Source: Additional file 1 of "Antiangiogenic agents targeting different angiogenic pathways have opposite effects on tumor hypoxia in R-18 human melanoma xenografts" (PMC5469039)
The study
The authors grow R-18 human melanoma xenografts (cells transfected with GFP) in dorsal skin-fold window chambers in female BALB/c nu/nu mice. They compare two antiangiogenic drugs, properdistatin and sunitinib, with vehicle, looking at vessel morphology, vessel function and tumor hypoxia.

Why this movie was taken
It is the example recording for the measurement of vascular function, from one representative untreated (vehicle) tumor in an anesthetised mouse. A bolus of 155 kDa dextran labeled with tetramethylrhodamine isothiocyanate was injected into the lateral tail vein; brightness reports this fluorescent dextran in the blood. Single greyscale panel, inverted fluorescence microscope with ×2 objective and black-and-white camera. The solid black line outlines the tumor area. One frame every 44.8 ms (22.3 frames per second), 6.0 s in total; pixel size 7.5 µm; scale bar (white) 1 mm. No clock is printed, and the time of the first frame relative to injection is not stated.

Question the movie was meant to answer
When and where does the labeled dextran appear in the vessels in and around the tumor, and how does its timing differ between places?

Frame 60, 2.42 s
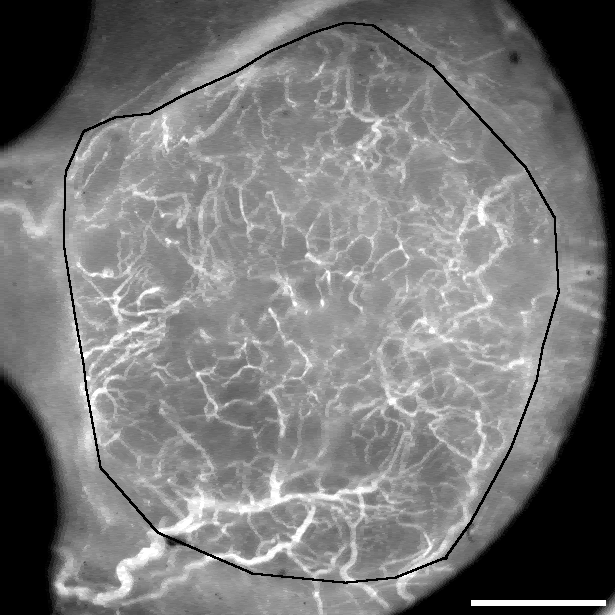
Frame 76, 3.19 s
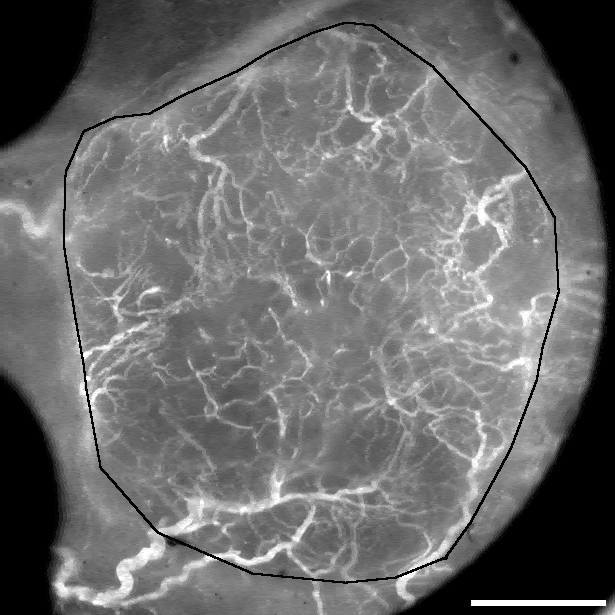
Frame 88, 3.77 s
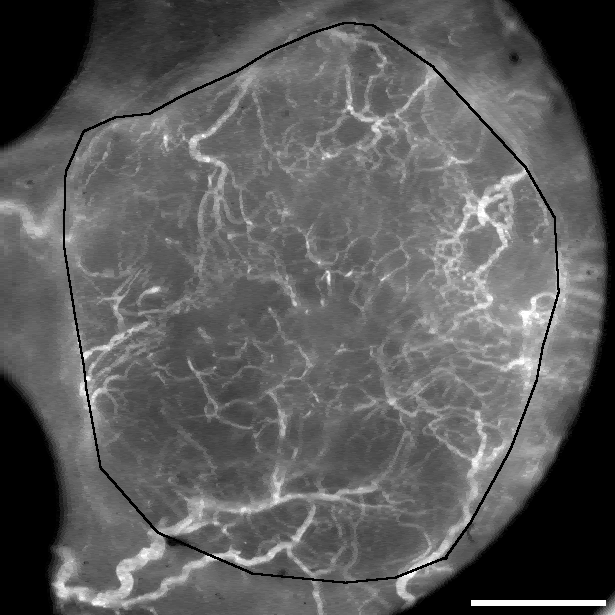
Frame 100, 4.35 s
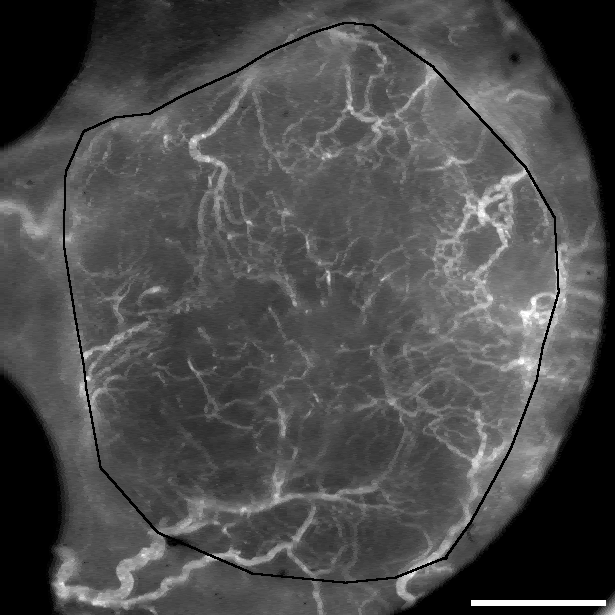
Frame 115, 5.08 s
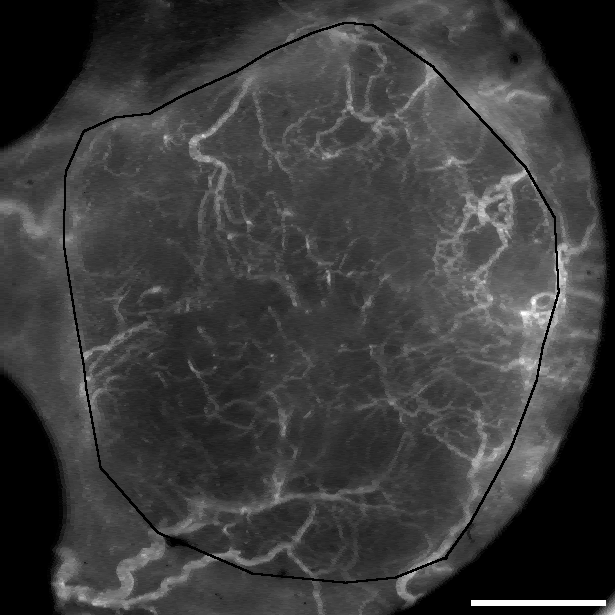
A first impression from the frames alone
The tumor washes out in territories, with a fairly sharp haze edge between a fast and a slow one. Seen: from about 2.6 to 4.3 s the lower interior becomes clearly darker than the upper interior. The change happens across a narrow edge near the ends of the fan and of the parallel venous tributaries. The edge is not a smooth gradient. The darker side is the side that drains first. Inference: neighboring capillary beds may be nearly separate hemodynamic units, each emptying on the schedule of its own vein, with few connections across the boundary. A step in tissue thickness or in the depth of underlying skin could also produce an edge, but a static step should be present throughout. This one strengthens during washout. The notes describe regional fading but not the boundary.

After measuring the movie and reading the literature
One short sharp timing border inside a tumor
In one untreated mouse melanoma, two touching patches fill with dye and lose it at different times across a border about a tenth of a millimetre wide and half a millimetre long; most other timing changes in the tumor are gradual or lie on large veins, and the cause is untested.

What is missing comes first. There is one movie of one tumor, with no depth and no way to follow flow across the border. Whether neighboring beds are hydraulically separate therefore cannot be tested here. Part of the first reader's description also came out against it.

The reader saw the lower interior darken before the upper across a sharp edge, and proposed territories. One stretch of that edge is real. Where the parallel tributaries of the winding vein end (about x 225-290, y 280), haze timing steps over 34-128 micrometres in 6 of 6 column blocks. Below it the tissue fills and empties early (peak 1.79 s, half-fall 3.82 s); above it, late (2.15 and 4.35 s). The lower side is brighter until about 2.1 s and dimmer afterwards: ln(upper/lower) runs from -0.35 to +0.31. Fixed thickness alone cannot reverse like that. Split halves of each patch agree within 0.025, and only 0.6% of slow-patch pixels overlap the fast patch.

The rest is weaker. At the fan end the contrast is already present during filling and grows only modestly. The fast patch has a smooth lower side. The tumor-wide washout ratio has a single peak. A census found 23 reversing steps; 4 of 23 passed sharpness tests, 2 of them this same edge and 2 at large veins. Random points passed 3 of 400. So one sharp border away from large veins was counted, not a tumor divided into territories.

Cause is inference. The fast patch lies near an early arteriole; the slow patch holds the roots of a late vein, whose late-bright vessels peak progressively later away from the edge. An early, arterial-side patch touching a venous-root zone is the likeliest reading, at about 60%. I tested my own stronger version, in which blood passes from the fast patch into the slow one, and it was not favored: the slow curve fits better directly from arteries (rms 1.1-1.4) than from the fast patch (5.1). A mixture with a nearby tributary also fits well (2.9), so blurred venule light contributes more than I first allowed, although the darkest slow pixels still differ (0.57 vs 0.44).

The source paper's Fig 3a maps peak time from this movie and shows the early patch below later tributaries, without comment. All four figures and the main text were checked; none discusses washout or borders. The nearest paper opened, PMC3386940, reports central supply, peripheral drainage and gradually rising supply time in the same tumor line. What is left is one short border and its reversal between filling and washout.

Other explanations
(1) Parallel, nearly separate hemodynamic units (first reader). For: abrupt step; U is fitted best directly from arterial inputs; upper-left artery's tuft ends near (283,232). Against: one-peaked histogram, only 1 such border away from large veins, drainage of P not traced. About 15%. 
(2) Mainly out-of-focus venule light over U. For: P plus nearby tributary fits (rms 2.9), better than P with dispersion (5.1), correcting my earlier comparison that used only the distant winding vein (6.9). Against: U's darkest fifth still 0.57 vs 0.44 in P, though blur may reach there too. About 20%; overlaps with the main explanation. 
(3) Static thickness or depth as sole cause: about 3% for the central edge; a good account of much of the fan end and dark lower-left patch. 
(4) Display scaling, bleaching, drift, saturation: about 2%; a global change cannot reverse local contrast, though an unknown black level could alter ratio sizes.

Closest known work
Nearest: PMC3386940 (opened). Same R-18 tumor line, chamber and BST method: supplying arterioles central, capillaries in the middle zone, venules peripheral; BST rises gradually outward in all R-18 tumors; large intratumor heterogeneity. It covers early and late regions and the slow rim. Left as new: one local sharp border, and its reversal from filling to washout. 
PMC8426228 (opened, passages): same assay; arteriole, capillary and venule curves separate; functional shunts discussed; no border in passages read. 
PMC3489843 (opened, passages): BST in R-18 under sunitinib; no border in passages read. 
PMC5363551 (opened, passages): BST and plasma velocities in R-18; no border in passages read; its movies not viewed. 
PMC2435008 (tried, not in the open collection). 
PMC2362789 (not opened; abstract opening only): pO2 gradients along the flow path.

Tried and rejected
Static thickness as sole cause at the central edge (rejected by sign reversal). Fan-end continuation of the timing edge (rejected). Tumor-wide discrete territories (not supported). Uniqueness of the step (rejected as first stated: 23 reversing steps, 3 separate sharp places). P feeding U in series (not favored). Blur as excluded (withdrawn: a nearby-tributary mixture fits well). Pure delay from P (rms 7.1). P draining to the lower vein: timing compatible (lower-vein 80% fall 3.05-3.40 s vs P 2.82 s) but not traced.

